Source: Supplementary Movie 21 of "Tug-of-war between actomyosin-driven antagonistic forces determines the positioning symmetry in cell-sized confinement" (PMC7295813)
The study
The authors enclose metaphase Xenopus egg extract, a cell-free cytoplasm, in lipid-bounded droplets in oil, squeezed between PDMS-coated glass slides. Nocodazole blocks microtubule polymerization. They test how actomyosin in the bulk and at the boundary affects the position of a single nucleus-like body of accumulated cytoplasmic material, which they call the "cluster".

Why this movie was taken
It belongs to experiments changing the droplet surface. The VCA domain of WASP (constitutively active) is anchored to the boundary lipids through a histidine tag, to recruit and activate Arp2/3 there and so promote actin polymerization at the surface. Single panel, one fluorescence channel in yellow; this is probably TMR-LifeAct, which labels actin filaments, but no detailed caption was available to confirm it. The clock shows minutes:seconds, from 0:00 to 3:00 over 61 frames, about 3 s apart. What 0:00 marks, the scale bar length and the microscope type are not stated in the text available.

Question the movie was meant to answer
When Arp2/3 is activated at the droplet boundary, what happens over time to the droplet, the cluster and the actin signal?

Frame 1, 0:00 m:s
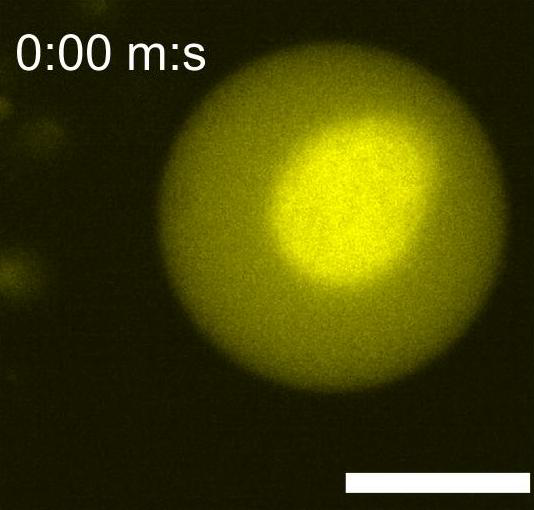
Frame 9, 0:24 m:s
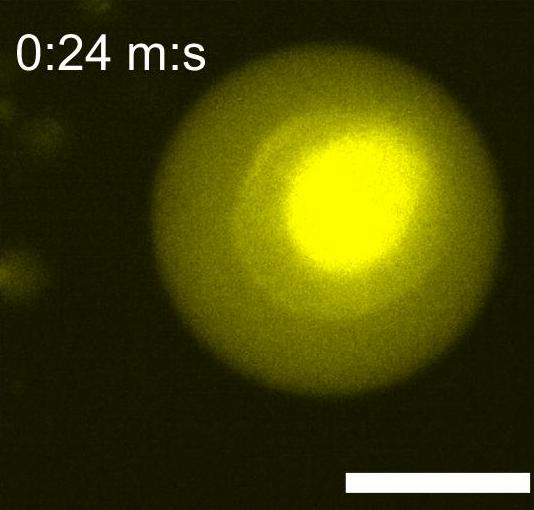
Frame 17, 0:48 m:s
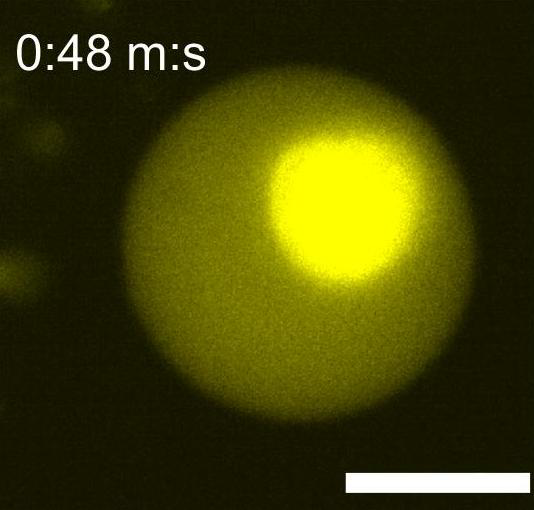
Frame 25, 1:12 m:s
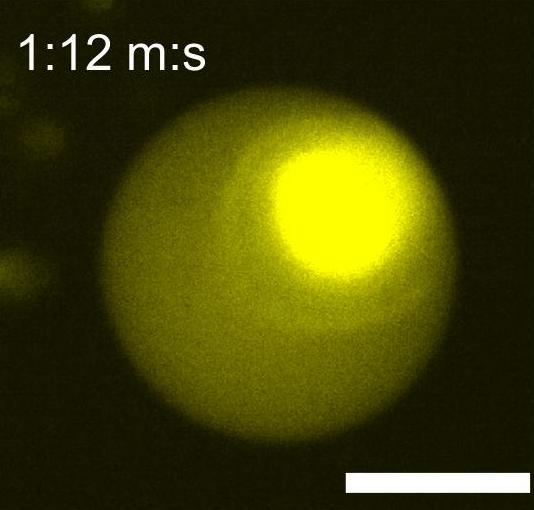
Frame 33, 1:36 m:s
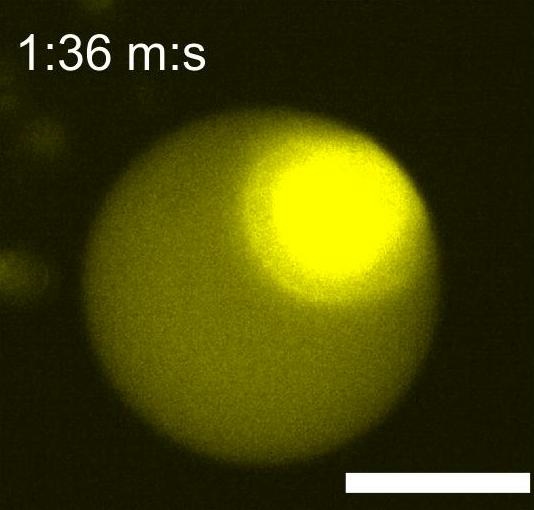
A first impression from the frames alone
Actin signal ratchets up in the cluster instead of returning to its starting level after a wave. Seen: the core is grainy and mostly below saturation at 0:00, but is saturated by about 0:24 and stays so through the quiet interval before the second launch. The bulk cytoplasm does not brighten lastingly and looks slightly dimmer late on. Inference: in a steady assembly and disassembly cycle, the end of one wave should resemble the end of the previous one. Here the cluster may gain F-actin faster than it loses it, through early ageing after droplet formation, surface-made branched actin being swept in, or slow turnover in a dense gel. Axial drift or LifeAct redistribution could also contribute.

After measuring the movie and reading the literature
Actin core brightens because it is still shrinking
In this one frog-egg-extract droplet the actin-rich core brightens over the first half minute mainly while it is being squeezed into a smaller area, as in 6 of 8 comparison droplets; after that the display clips, so whether each wave leaves extra actin behind cannot be read from the core.

The question is whether the cluster keeps actin from each wave, so that its signal climbs instead of returning. The decisive test, unclipped core intensity at matched wave phase, cannot be run on this file: the core is fully clipped from 0:30 to about 2:10.

The basic sighting is right in this one droplet. The core is grainy and unsaturated at 0:00 (median 238) and clipped by 0:24-0:30, through the pause before the next wave. The bulk dims modestly, but the droplet also spreads by 8%. Rim width, reference objects and core position are steady during the rise, which argues against focus, lamp or position effects.

The rise starts at 0:00, whereas the wave ring reaches the core at about 28 s. From 3 to 18 s the core area falls 7% and contrast rises 8%, their product staying within 1%. This holds within 3% for bulk references of 90-130 and thresholds of 0.5-0.7, but scatters when camera background is the reference. Signal within 100 px of the core also rises 4%, so some material flows in as well. Compaction is thus the main, not the only, contributor; it is inferred, not manipulated.

Comparison droplets, none stated to carry VCA, agree. A core going from unsaturated to saturated occurs in 7 of 8, and brightening with shrinking in 6 of 8; Y27632 1 mM and mDia2 do not show the pairing. With CK666 the level rises from 198 to 240 as area falls 27% at nearly constant product, which jumps only when a wave arrives. Phalloidin behaves alike before clipping. In Movie 1 the product falls 11%, so mass is only roughly conserved. Surface Arp2/3 activation is therefore not necessary; an added effect is untested.

A small gain per wave is not excluded. Pre-wave excess above a fixed level is 2.74, 2.85, 2.93 million, but total signal in the same circle is 5.41, 5.52, 5.40 million, and after 2:15 the core becomes less clipped. In mDia2 the between-wave area grows about 35%, again with a clipped core.

The paper describes and shows the contraction and brightening (Fig. 1c-e, Supplementary Figs 4, 6, 8), without plotting core intensity. For VCA it gives position, wave period and this movie. PMC7173961 reports aggregates within minutes and a steady state set by rapid disassembly.

Verdict: the brightening is real, its persistence is partly display clipping, early compaction is the best explanation (about 80%), and a per-wave ratchet is unproven. Low interest.

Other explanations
1. Net F-actin gain per wave (true ratchet): about 10% as main cause, 30% as an added contribution. For: pre-wave excess rises 2.74, 2.85, 2.93 million and area above 180 also rises; in mDia2 Movie 17 the between-wave half-maximum area is 11,462, 12,564, about 14,100, 15,501 px. Against: total signal in the same circle does not rise by the third phase (5.41, 5.52, 5.40); first rise precedes wave arrival; core dims after 2:15; cores clipped; one droplet each.
2. Surface-made (VCA) branched actin as a necessary cause: under 5%. 7 of 8 droplets without stated VCA also reach saturation, including CK666. An added VCA effect is untested: no same-batch droplet of matched age.
3. Focus, lamp or position effect: under 5%. Steady rim, reference objects and core position; axial motion of the core alone is not excluded.
4. LifeAct redistribution rather than actin: about 10%; untestable with one channel.
5. Display clipping makes "stays saturated" uninformative: certain for 0:30-2:10; it does not create the initial rise.

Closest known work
Nearest: the source paper PMC7295813 (opened): same contraction into a bright dense cluster, shown in images and kymographs without stated VCA; core intensity not quantified. PMC7173961 (opened): Xenopus-extract droplets in which contraction builds a dense aggregate within minutes, and rapid disassembly limits accumulation so a steady state is reached (about 1 min contraction and turnover time); continuous flow, no VCA. PMC13639344 (review, opened): global contraction gathers organelles into a cluster, then waves in a dynamic steady state. Left as new: only the measured area-brightness trade-off in this VCA droplet, a detail; a per-wave gain is not established.

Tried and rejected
Matched-phase core intensity: impossible once clipped (R and G saturate, blue carries no signal). Edge slope as amplitude proxy: dominated by the wave ring (1.2-5.0 over a cycle). Signal in a band outside the 170 contour: returns to its value by construction. Excess with a floating bulk reference (2.53, 2.77, 2.98 million): inflated by the falling reference, replaced by a fixed one, which gave a smaller rise. Total droplet signal: clipped and confounded by spreading. Far bulk: unavailable in most early frames. Area-contrast product once clipped: not a mass, so later falls in Movies 1, 6 and 8 are not used. VCA as necessary cause: rejected.

